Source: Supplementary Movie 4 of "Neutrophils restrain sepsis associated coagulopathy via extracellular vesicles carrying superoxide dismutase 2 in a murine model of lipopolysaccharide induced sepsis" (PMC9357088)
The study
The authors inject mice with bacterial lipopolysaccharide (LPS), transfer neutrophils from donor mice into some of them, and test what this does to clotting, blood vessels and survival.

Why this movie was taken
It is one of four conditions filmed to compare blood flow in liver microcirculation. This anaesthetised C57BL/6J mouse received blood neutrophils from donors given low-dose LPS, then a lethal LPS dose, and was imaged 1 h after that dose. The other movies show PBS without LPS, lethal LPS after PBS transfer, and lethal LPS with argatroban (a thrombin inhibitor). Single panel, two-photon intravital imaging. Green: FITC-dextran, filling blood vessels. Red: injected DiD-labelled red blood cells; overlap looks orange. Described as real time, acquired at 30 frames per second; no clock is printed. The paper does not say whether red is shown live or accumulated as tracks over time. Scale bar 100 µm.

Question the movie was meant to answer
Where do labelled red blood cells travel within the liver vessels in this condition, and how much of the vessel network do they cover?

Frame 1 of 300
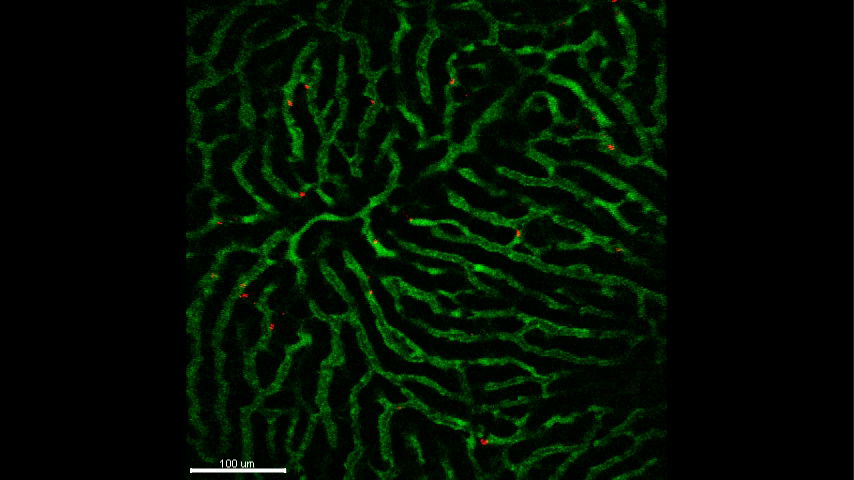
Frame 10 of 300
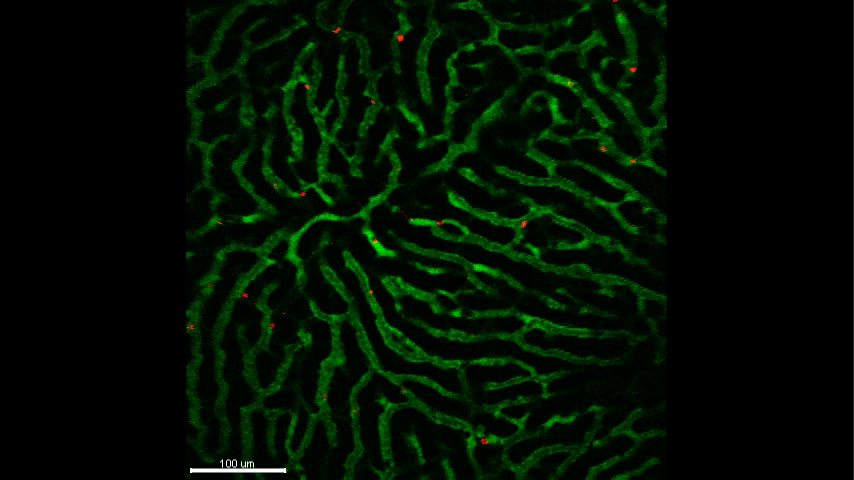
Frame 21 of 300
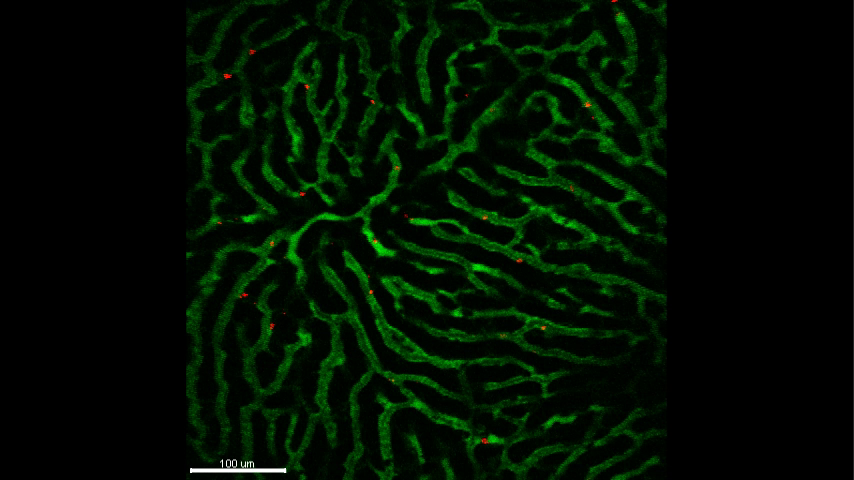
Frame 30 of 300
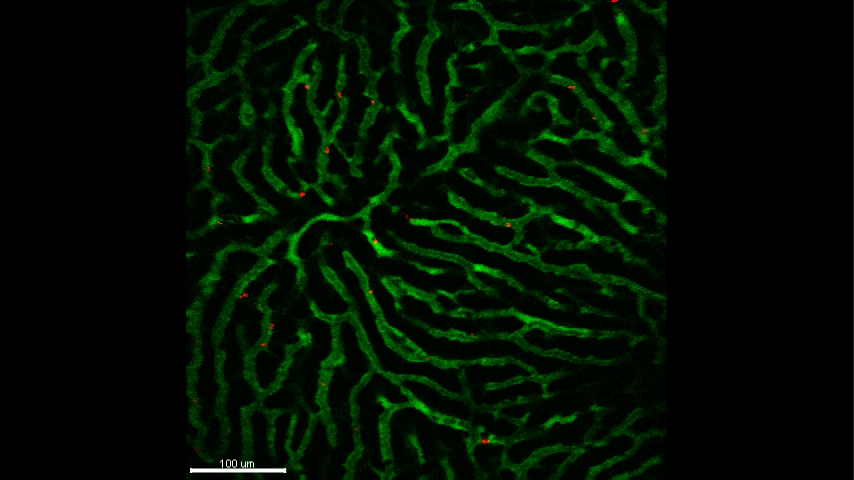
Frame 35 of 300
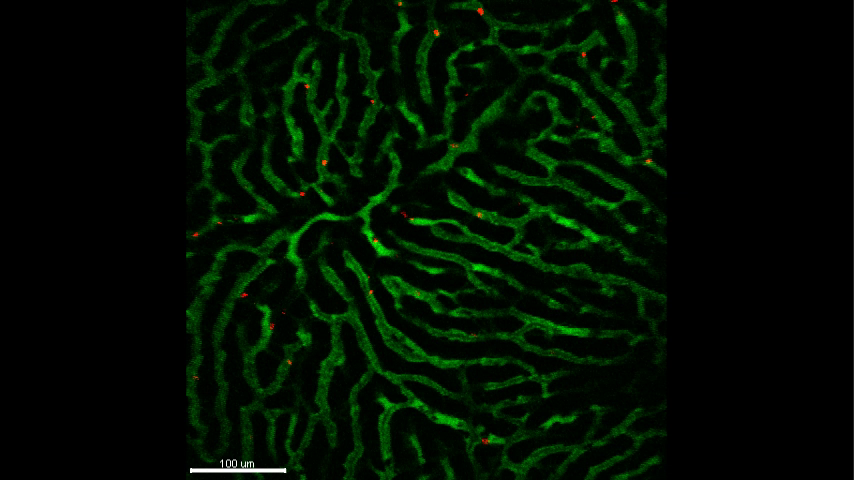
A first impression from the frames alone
A plasma-filled bridge between sectors carries no labelled red cells while its neighbour at the same fork is tracked. Frames: the arch holds bright dextran throughout and stays untracked in all four accumulated maps, while the sinusoid above and then the start of the short branch gain DiD tracks. Labelled cells reach the fork, but none was seen in the crown. Its course is also unusual: it runs around the pole and links sectors, whereas most other vessels run radially. Established: at uneven forks the slow daughter can receive plasma alone. Inference: a bridge joining two points of similar pressure near a common inlet would have almost no driving pressure, so it could act as a standing plasma reservoir without any clot. Partial obstruction is an alternative. So is a vessel of another type, such as a terminal portal or arterial twig.

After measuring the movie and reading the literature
Sparse cells stall and reverse in liver bridge
A curved liver vessel that looks empty because no dyed red cell entered it in 6.4 seconds is entered from its fork by four undyed cell-sized shadows, two of which pass along it while the other two stop for about 1.5 seconds and then run back.

Limits first: pressure, depth, clot markers and vessel type cannot be tested in this movie, and flow in the adjoining sinusoids was not measured alongside the arch. The cause of what follows is inferred.

The first reader saw an arch without labelled red cells beside a tracked neighbour. That is right: 0 DiD cells appear in its crown over 191 live frames, while three reach the fork. The four maps add little, because they match growing projections of those same frames.

Unlabelled cells tell a different story. They exclude dextran and leave shadows. Four enter the arch from the fork at about frames 32, 73, 84 and 97. Two pass along to its left end. Two stop for about 1.5 s, move on, and then run back. So the arch is sparsely supplied, not cell-free, and 2 of 4 cells reversed. That pair moves together, with correlation 0.97 over the tracked interval, although their spacing varies from 25 to 30 pixels and half of the independent displacement windows are weak. Red-cell identity is likely, not proved.

The reader's low-pressure idea is thus partly supported: a bridge whose pressure difference changes sign would do this. It is not a standing reservoir. A neighbouring event offers another cause. The dark tail fills at frames 110-145 behind dark bodies, near the time of the stall. This could be a plug, a closed segment or a focus change. It happened once. Tail flow then stays forward in six of six windows even as the crown reverses, suggesting that the left junction feeds both; simply opening an outlet would favour forward crown flow.

Lack of DiD could be chance among few cells, but the labelled fraction is too poorly measured to decide. Nor is bright dextran a reliable sign of poor labelling elsewhere: the brightest vessels were not less labelled in this movie or PBS.

Slow or stalled columns are visible in 3 of 3 other movies, including PBS. The slow fraction is highest here, but with one field each this says nothing about treatment, and reversals were not counted elsewhere.

Fig. 2b appears to show this arch unlabelled and uncommented. Labelled area is the paper's functional measure, so this one vessel with moving shadows would be counted non-functional. Figs. 3-7 were not opened. The nearest opened work, PMC9270315, already predicts no flow or either-direction flow in redundant vessels. What remains is one liver example of a known kind.

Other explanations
1. A plug or closed segment in the tail opens and changes local flow: about 40% as contributor, overlapping the best explanation. For: dark tail and bodies, one filling event, frames 110-145, beginning near the crown stall. Against: 2 of 2 earlier cells (A, B) passed along the crown while the tail was dark; an added outlet should favour forward crown flow, but the crown later reversed. Plug, collapsed lumen and segment leaving focus cannot be separated.

2. Total red-cell exclusion by skimming: under 5%, contradicted by 4 of 4 cell-sized shadows if they are red cells. Partial skimming (few cells enter) remains likely but its flow split was not measured.

3. Fixed complete clot in the crown: under 5%; shadows move both ways.

4. Different vessel type (portal or arterial twig): about 15%, untested.

5. Focus change or breathing: about 5% for the tail filling, less for the crown shadows. XY drift is small, but z was not tested and I did not measure neighbours for simultaneous change. Shared map frames explain the agreement of the four maps.

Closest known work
Nearest opened: PMC9270315 (passages), theory in which a redundant vessel joins two branches, has a no-flow state at equal inlet pressures, and may carry flow either way or oscillate. Same: bridge and either-direction flow. Differs: model motivated by tumours; one reversal here is no evidence of a sustained oscillation. Left as new: only an in vivo liver example, 4 shadows in one vessel, unseen by the labelled-cell map.

PMC6750893 (passages opened): red-cell effects and balanced flow at divergent cortical capillary forks, in vivo and simulated; not a liver bridge or its reversal.

Not opened, abstracts only: PMC11480766, PMC7571285, PMC5114676, cell partitioning at microfluidic forks. PMC1550823, liver flow and adherence in a septic rat model.

Memory lead only: MacPhee and colleagues, 1995, intermittent mouse liver sinusoid flow with leukocyte plugging; not found in a check, so unchecked.

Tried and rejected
Four maps as independent evidence: rejected. First red-correlation match of map windows was ambiguous and partly opposed the later green match. Labelled fraction: unreliable, dips range 0-26 at the lowest threshold. Bright dextran as a general sign of few labelled cells: not supported; in this movie the brightest tenth of vessel pixels had red coverage 0.41 against 0.36 overall, PBS 0.65 against 0.46, argatroban 0.38 against 0.39, and only LPS+PBS fell, 0.13 against 0.24. Slow pixels had lower red coverage than fast in 4 of 4 movies, though barely in LPS+PBS (0.20/0.40, 0.28/0.47, 0.23/0.25, 0.25/0.41). Treatment effects: not testable from one field per condition.

